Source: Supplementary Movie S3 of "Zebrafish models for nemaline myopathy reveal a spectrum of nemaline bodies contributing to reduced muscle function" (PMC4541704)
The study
Nemaline myopathy is a muscle disease defined by rod-like (nemaline) bodies in muscle fibres. The authors make zebrafish that overexpress or lack muscle thin-filament proteins, film the muscle in living embryos and test its function.

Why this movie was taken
It is the wild-type protein counterpart to films of fish expressing the disease mutant ACTA1 D286G. The fish is Tg(ACTA1wildtype-eGFP)high, which strongly expresses human wild-type skeletal muscle alpha-actin fused to eGFP in its muscle. Green shows where this tagged actin is; there is no other marker. Single panel, lateral view, anterior to the left; each frame is a maximum projection of a confocal series. Myosepta are the sites of muscle attachment. The printed clock runs from 30.0 to 45.5 hpf (hours post-fertilization) over 32 frames, which fits 30 min per frame, although the caption says 10 min. The black area at the left of the last frame is probably outside the imaged field. No scale bar.

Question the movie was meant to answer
How is tagged wild-type actin distributed in the muscle over this period, and does it form any abnormal structures; if so, of what shape, where and when?

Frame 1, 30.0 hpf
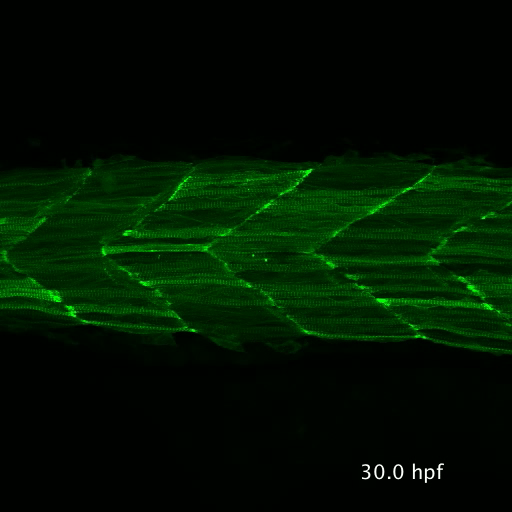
The trunk muscle of this embryo is a series of chevron-shaped myotomes, whose fibres run lengthwise and attach at each end to a myosepta. Inside each fibre, actin thin filaments anchored at Z-discs slide past myosin to shorten the sarcomeres, and the fibre ends pass that force to the myoseptum and on to the next segment. In nemaline myopathy, thin-filament proteins collect into rod-like bodies. This fish strongly expresses unmutated human actin-eGFP, so the film tests whether tagged actin in excess builds normal myofibrils or accumulates abnormally without the D286G change.

At 30 hpf the fibres already span their myotomes and have assembled sarcomeres: regular cross-striations show much of the tagged actin in repeating register, most likely within thin filaments. Fibres differ in brightness, probably because transgene expression or maturity varies from cell to cell. Actin-eGFP is also concentrated at many fibre ends, as patchy, blocky deposits along the myosepta. Thin filaments normally anchor to the membrane there and new sarcomeres are probably added, so this could be ordinary enrichment or early excess accumulation; one frame cannot separate them. Away from the ends I see no clear rods, only a few small bright spots in one central myotome, whose identity is uncertain.

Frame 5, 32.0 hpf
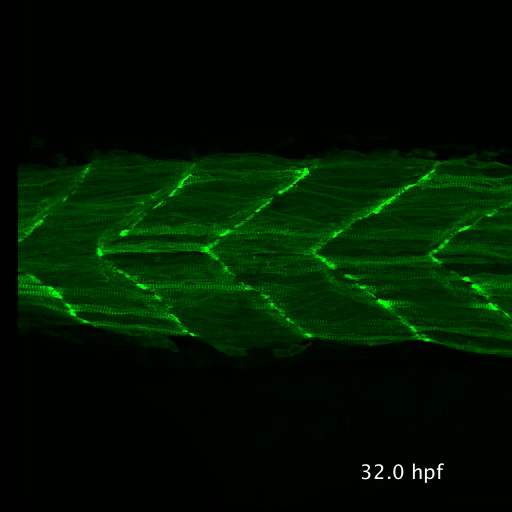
The fibres are concentrating more tagged actin at their ends, where they anchor to the myosepta, while the outermost layer of muscle begins to leave the imaged volume. The deposits persist at the same fibre ends and most brighten, by about a third at the central chevron tips. Continued synthesis, with slow turnover where filaments anchor, could produce that.

Between 31.5 and 32 hpf many lengthwise fibres vanish from their middles, not evenly. A bright ventral fibre loses more than half its signal along its centre within 30 min, yet keeps striated stubs and bright deposits at both ends. In the dorsal half of a central myotome, plain, slightly oblique fibres come into view where striated ones were. A myotome surface bulging past the top of the confocal stack would remove fibre middles first; bleaching or movement of actin to the ends fits less well, because neighbouring muscle keeps its signal and the stubs keep their striations.

The sarcomeres still in view stay in register. The small spots in the central myotome fade within about 1.5 h, so they were probably not stable nemaline bodies, and no rods have appeared along the shafts.

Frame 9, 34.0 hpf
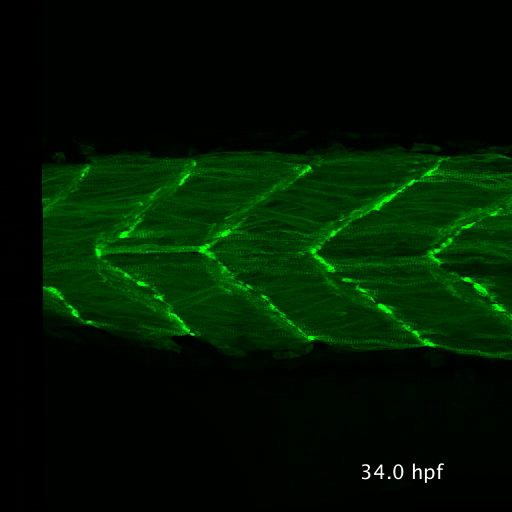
The fibres go on loading actin at many of their ends while the visible make-up of the muscle shifts from slow to fast. Deposits at the chevron tips and ventral corners keep brightening in place, by about a fifth to a third, so these pools are still growing. Others are past their peak: on the dorsal limb of one central myoseptum the patches lose intensity together with their fibres.

Several lengthwise, striated fibres fade, most clearly in the anterior ventral muscle, and the striated stubs left at some fibre ends shorten. Oblique fibres become easier to see, and a second, granular band of actin appears along the myosepta, offset from the blocky patches. In zebrafish the slow fibres form a surface layer over obliquely oriented fast fibres (PMC10713478), so the patches probably end slow fibres and the granular band ends the fast fibres beneath. The fading therefore does not show sarcomere loss. Fast muscle is also brightening as a whole, which suggests it is accumulating actin-eGFP.

Striations persist in the fibre just dorsal to the horizontal midline. A faint small body appears within a central ventral myotome near 32.5 hpf and persists; no clear rods form in the shafts.

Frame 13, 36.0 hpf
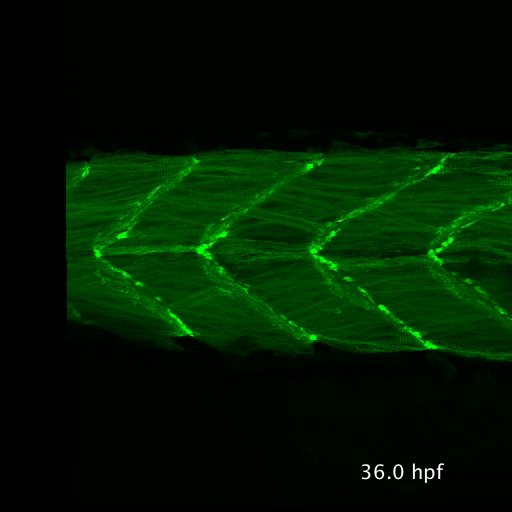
The fibre ends now behave in two ways. At the chevron tips and ventral corners the actin deposits keep growing: at the second tip the brightly loaded area enlarges by about half in two hours. Along the middle of the ventral limbs the blocky patches shrink and dim in place, sharply around 35.5 hpf on the most posterior limb, and the most anterior ventral group nearly disappears as the field edge closes in.

The striated, probably slow fibres beside the fading patches go too, while the granular band behind them stays and the oblique, probably fast fibres remain visible and continue to brighten. Losing fibre and end deposit together, with the layer beneath intact, is what I would expect if the bulging flank carried the surface layer out of the imaged volume. The furrowed midline and the curving ventral edge lie farther in and would keep their surface fibres longest, which fits where deposits persist. Local actin turnover could still contribute. The central myotomes also grow taller from dorsal to ventral, as expected of growing muscle.

The deposits do not spread into the shafts, and no clear rods appear there. The sarcomeres still resolved keep their register, so the tagged actin is not visibly disrupting them.

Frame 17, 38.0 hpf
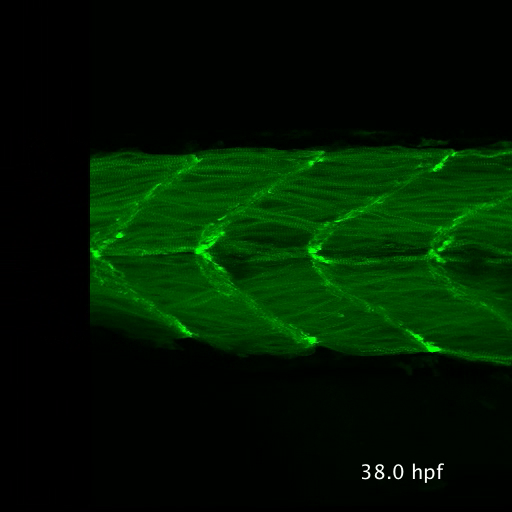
The muscle loses more blocky actin deposits along the middle of its ventral limbs, leaving a finer, granular band along the myosepta, while the second chevron tip and the second and third ventral corners still gain actin. In the anterior ventral limb, two patches nearly vanish within the first half hour, and the one nearest the chevron tip thins out later. Patches on the next-but-one myoseptum fade in place too, a dorsal deposit near the anterior tip shrinks to a compact spot, and the first ventral corner and the most posterior tip begin to decline.

The striated fibre along the anterior horizontal midline stands out less as the muscle around it brightens, and dorsal fibres show clearer striations. This strengthens the view that the blocky deposits belong to superficial slow fibres and the granular bands to the ends of deeper fast fibres. Loss of the surface layer from the imaged volume explains most of the change, and actin turnover may add to it.

One small bright body persists within a central ventral myotome, at the end of a faint lengthwise thread, and brightens towards 38 hpf. It is too poorly resolved to call a rod, and the fibres around it show no spreading aggregation.

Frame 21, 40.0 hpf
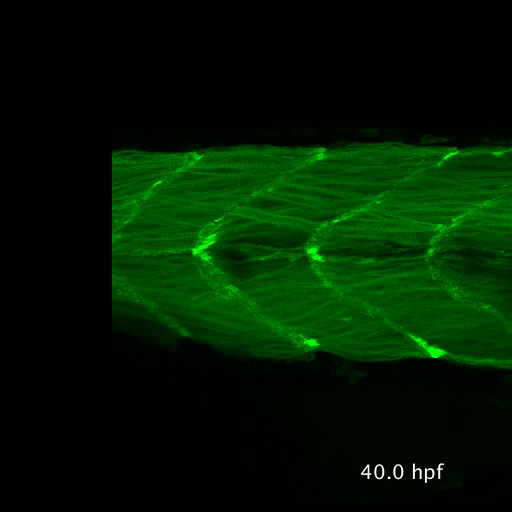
The fibres now keep their largest actin deposits at only a few attachment sites, and those reach their peak. At the second chevron tip the patches just dorsal to the midline close into a more solid streak, and the ventral corners of the second and third myosepta become their brightest yet. At the most posterior tip, patches shrink steadily to a thin line, mostly in the first hour, and a blocky dorsal end on the third myoseptum is reduced to a slender one.

The anterior ventral corner fades together with the muscle around it, while dorsal muscle stays bright. That favours the anterior ventral flank tilting out of the imaged volume. The anterior tip and its compact dorsal spot simply leave the field.

One structure runs against the fading. Within the granular band on the dorsal limb of the anterior myoseptum, a thin line of actin condenses into a solid, slender, slightly curved body about four sarcomeres long. It could be packed filaments at fast-fibre ends or an early aggregate.

Dorsal fibres remain clearly striated, so sarcomere order survives. The small body in the central ventral myotome stands out more clearly than before, as a short streak along the fibre, without spreading.

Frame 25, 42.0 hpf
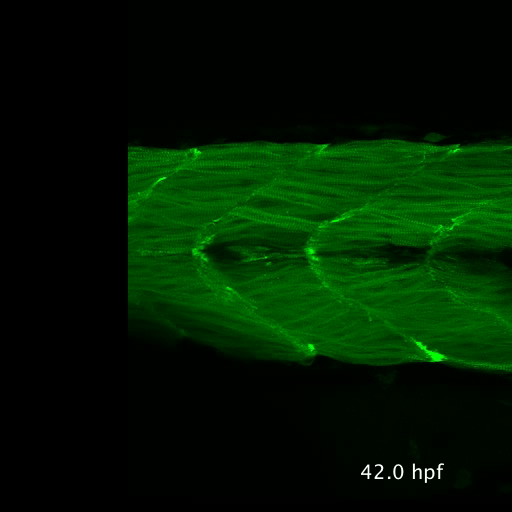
The fibre ends at the second chevron tip now give up most of their concentrated actin: the streak just dorsal to the midline breaks into smaller patches and dims stepwise over the two hours, and the third tip declines too. The second ventral corner shrinks, while the third stays strongly actin-rich.

Muscle signal as a whole has levelled off but not fallen, and striations in dorsal fibres beside the fading tip are at least as clear as before, so general bleaching does not explain the loss. The actin-poor gap along the horizontal midline widens markedly, which could mean growth of the septum or a deeper view; the deeper view would also remove surface fibres at the tips. The anterior ventral corner nearly vanishes while the muscle around it darkens too, again favouring imaged depth there. Local actin turnover may contribute.

The slender curved body on the anterior dorsal myoseptum continues to brighten and lengthens slightly, unlike the fading patches.

The small body in the central ventral myotome disappears by 41.5 hpf. It had lasted about 8 h, so it was not a passing fluctuation, and its loss could mean dispersal or movement out of view. Another compact spot appears beside a midline strand, identity unknown; no clear rods are resolved in the shafts.

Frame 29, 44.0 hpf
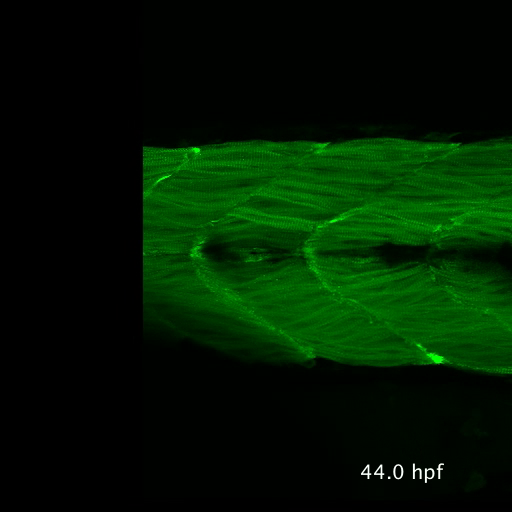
The fibres continue to give up their concentrated end pools, so that most attachment sites now carry only a fine, granular band of actin. The second ventral corner holds its deposit for about half an hour, then fades in place until little stands out. The bright patches at the second and third chevron tips soften, and a patch midway down the second ventral limb blends into its septal band mainly in the last half hour. The third ventral corner loses about a third of its bright area, but its core stays intense.

The last striated slow fibre along the ventral edge beside that corner, which has been receding towards it, is now almost lost from view. The anterior ventral muscle darkens as a whole while dorsal muscle keeps its brightness. Both fit a slow roll of the growing trunk that takes the ventral flank out of the imaged volume from anterior to posterior; actin turnover may still contribute.

The slender body on the anterior dorsal myoseptum gains more actin and now stands out as a solid, rod-shaped or ribbon-like streak along the fibre ends. It is the best candidate here for an abnormal accumulation, though no Z-disc marker shows whether it is a nemaline body.

The paired fibres dorsal to the midline keep crisp striations, so their sarcomeres remain ordered. The compact spot beside the midline strand is no longer distinct.

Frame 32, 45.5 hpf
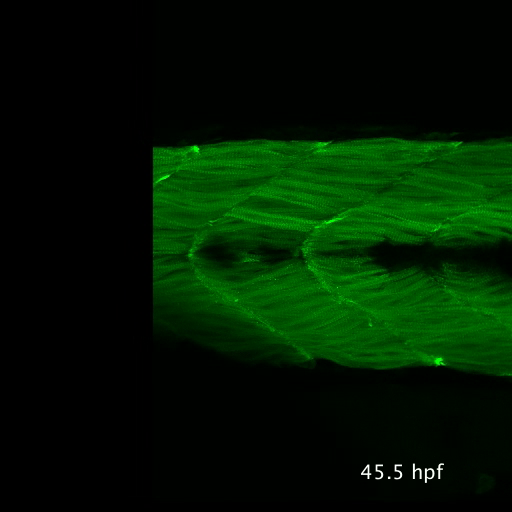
The muscle now gives up its last large ventral end pool: the third corner's deposit shrinks to a small remnant, mostly in the final hour. The ventral corners have therefore faded in order from anterior to posterior. The ventral muscle around the first two corners dims with them, which favours a progressive tilt of the trunk over older myotomes remodelling their attachments first.

At the most posterior chevron tip, the patches dorsal to the midline thin to a narrow line as the actin-poor midline gap widens around them. Slender deposits on the dorsal limbs do not follow this decline. The rod-shaped one on the anterior myoseptum, about five sarcomeres long, is as bright as it has been and holds roughly twice the excess actin it had near 38.5 hpf. A compact spot becomes clearer on the second ventral septum, and a small stalked body brightens on the third; their identities are unknown.

The paired dorsal fibres keep striations in register. Over 15 h, tagged wild-type actin stays compatible with sarcomere order. The early end patches mostly pass out of view, while at least one elongated accumulation builds at a myoseptum. I resolve no clear rods in the shafts, though small bodies could escape this resolution.

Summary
Trunk muscle fibres shorten through sarcomeres, in which actin thin filaments slide past myosin, and pass the force to myosepta at their ends. At 30 hpf lengthwise, probably slow fibres were already striated, so actin-eGFP had most likely entered thin filaments, with patchy deposits at many fibre ends. From 32 hpf these fibres disappeared middle first, leaving striated stubs and end deposits, and oblique, probably fast fibres came into view beneath; this is best explained by the bulging surface layer leaving the imaged volume. Patches along the limbs peaked near 31-35 hpf and then vanished with their fibres, exposing granular septal bands. Patches at the chevron tips and ventral corners mostly grew until 36-40 hpf, then faded, the ventral corners in anterior-to-posterior order. Meanwhile central muscle brightened nearly twofold between 32 and 42 hpf, the central myotomes became about a quarter taller, and the actin-poor midline gap widened after 40 hpf. A slender body on the anterior dorsal myoseptum grew from about 38 hpf to the end. Dorsal fibres remained striated.

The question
The movie answers this partly. Tagged wild-type actin is distributed in striated myofibrils throughout and concentrated at the myosepta. The concentrations are blocky patches at probable slow-fibre ends, largest at 32-40 hpf depending on the site, and granular bands at probable fast-fibre ends. I resolve no clear rods in the shafts; one small body in a central ventral myotome lasted about 8 h (32.5-41 hpf), and other spots were brief or appeared late. The best candidate abnormal structure is the elongated, slightly curved body on the anterior dorsal myoseptum: solid from about 38.5 hpf, four to five sarcomeres long, with its excess signal doubling by 45.5 hpf. The companion film of this line from 54 hpf shows curved, solid bodies forming at the myosepta, so this may be an early one. Patches are fewer and smaller in the low-expressing companion fish, and smaller ones occur in the D286G fish, so expression level may matter more than the mutation, although display settings differ. Without a Z-disc or attachment marker their nature is unresolved, and fading patches do not prove disassembly.

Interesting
First, the slender dorsal body gained actin while nearly every other end deposit faded. It could be an aggregate seeded at fast-fibre ends or densely packed normal filaments; confidence is high that it grew, low on its nature. Alpha-actinin labelling and electron microscopy of that myoseptum would test it.

Second, striated fibres vanished from the middle outward and the ventral corners faded from anterior to posterior. Slow fibres form a surface layer over oblique fast fibres (PMC10713478), so growth and tilt past the top of the stack fit well; confidence is fairly high. In the low-expressing fish, however, one slow-like fibre dims to about half while staying in view, so bleaching, dilution or turnover may also act. Full z-stacks with a slow-myosin reporter would separate these.

Third, deep fibres brightened and became more clearly striated while the end pools fell. Fast fibres may load actin-eGFP later than slow fibres, or deeper muscle may simply be better exposed; confidence is moderate that fast muscle gained signal. Depth-resolved measurements with a fast-myosin reporter would test it.

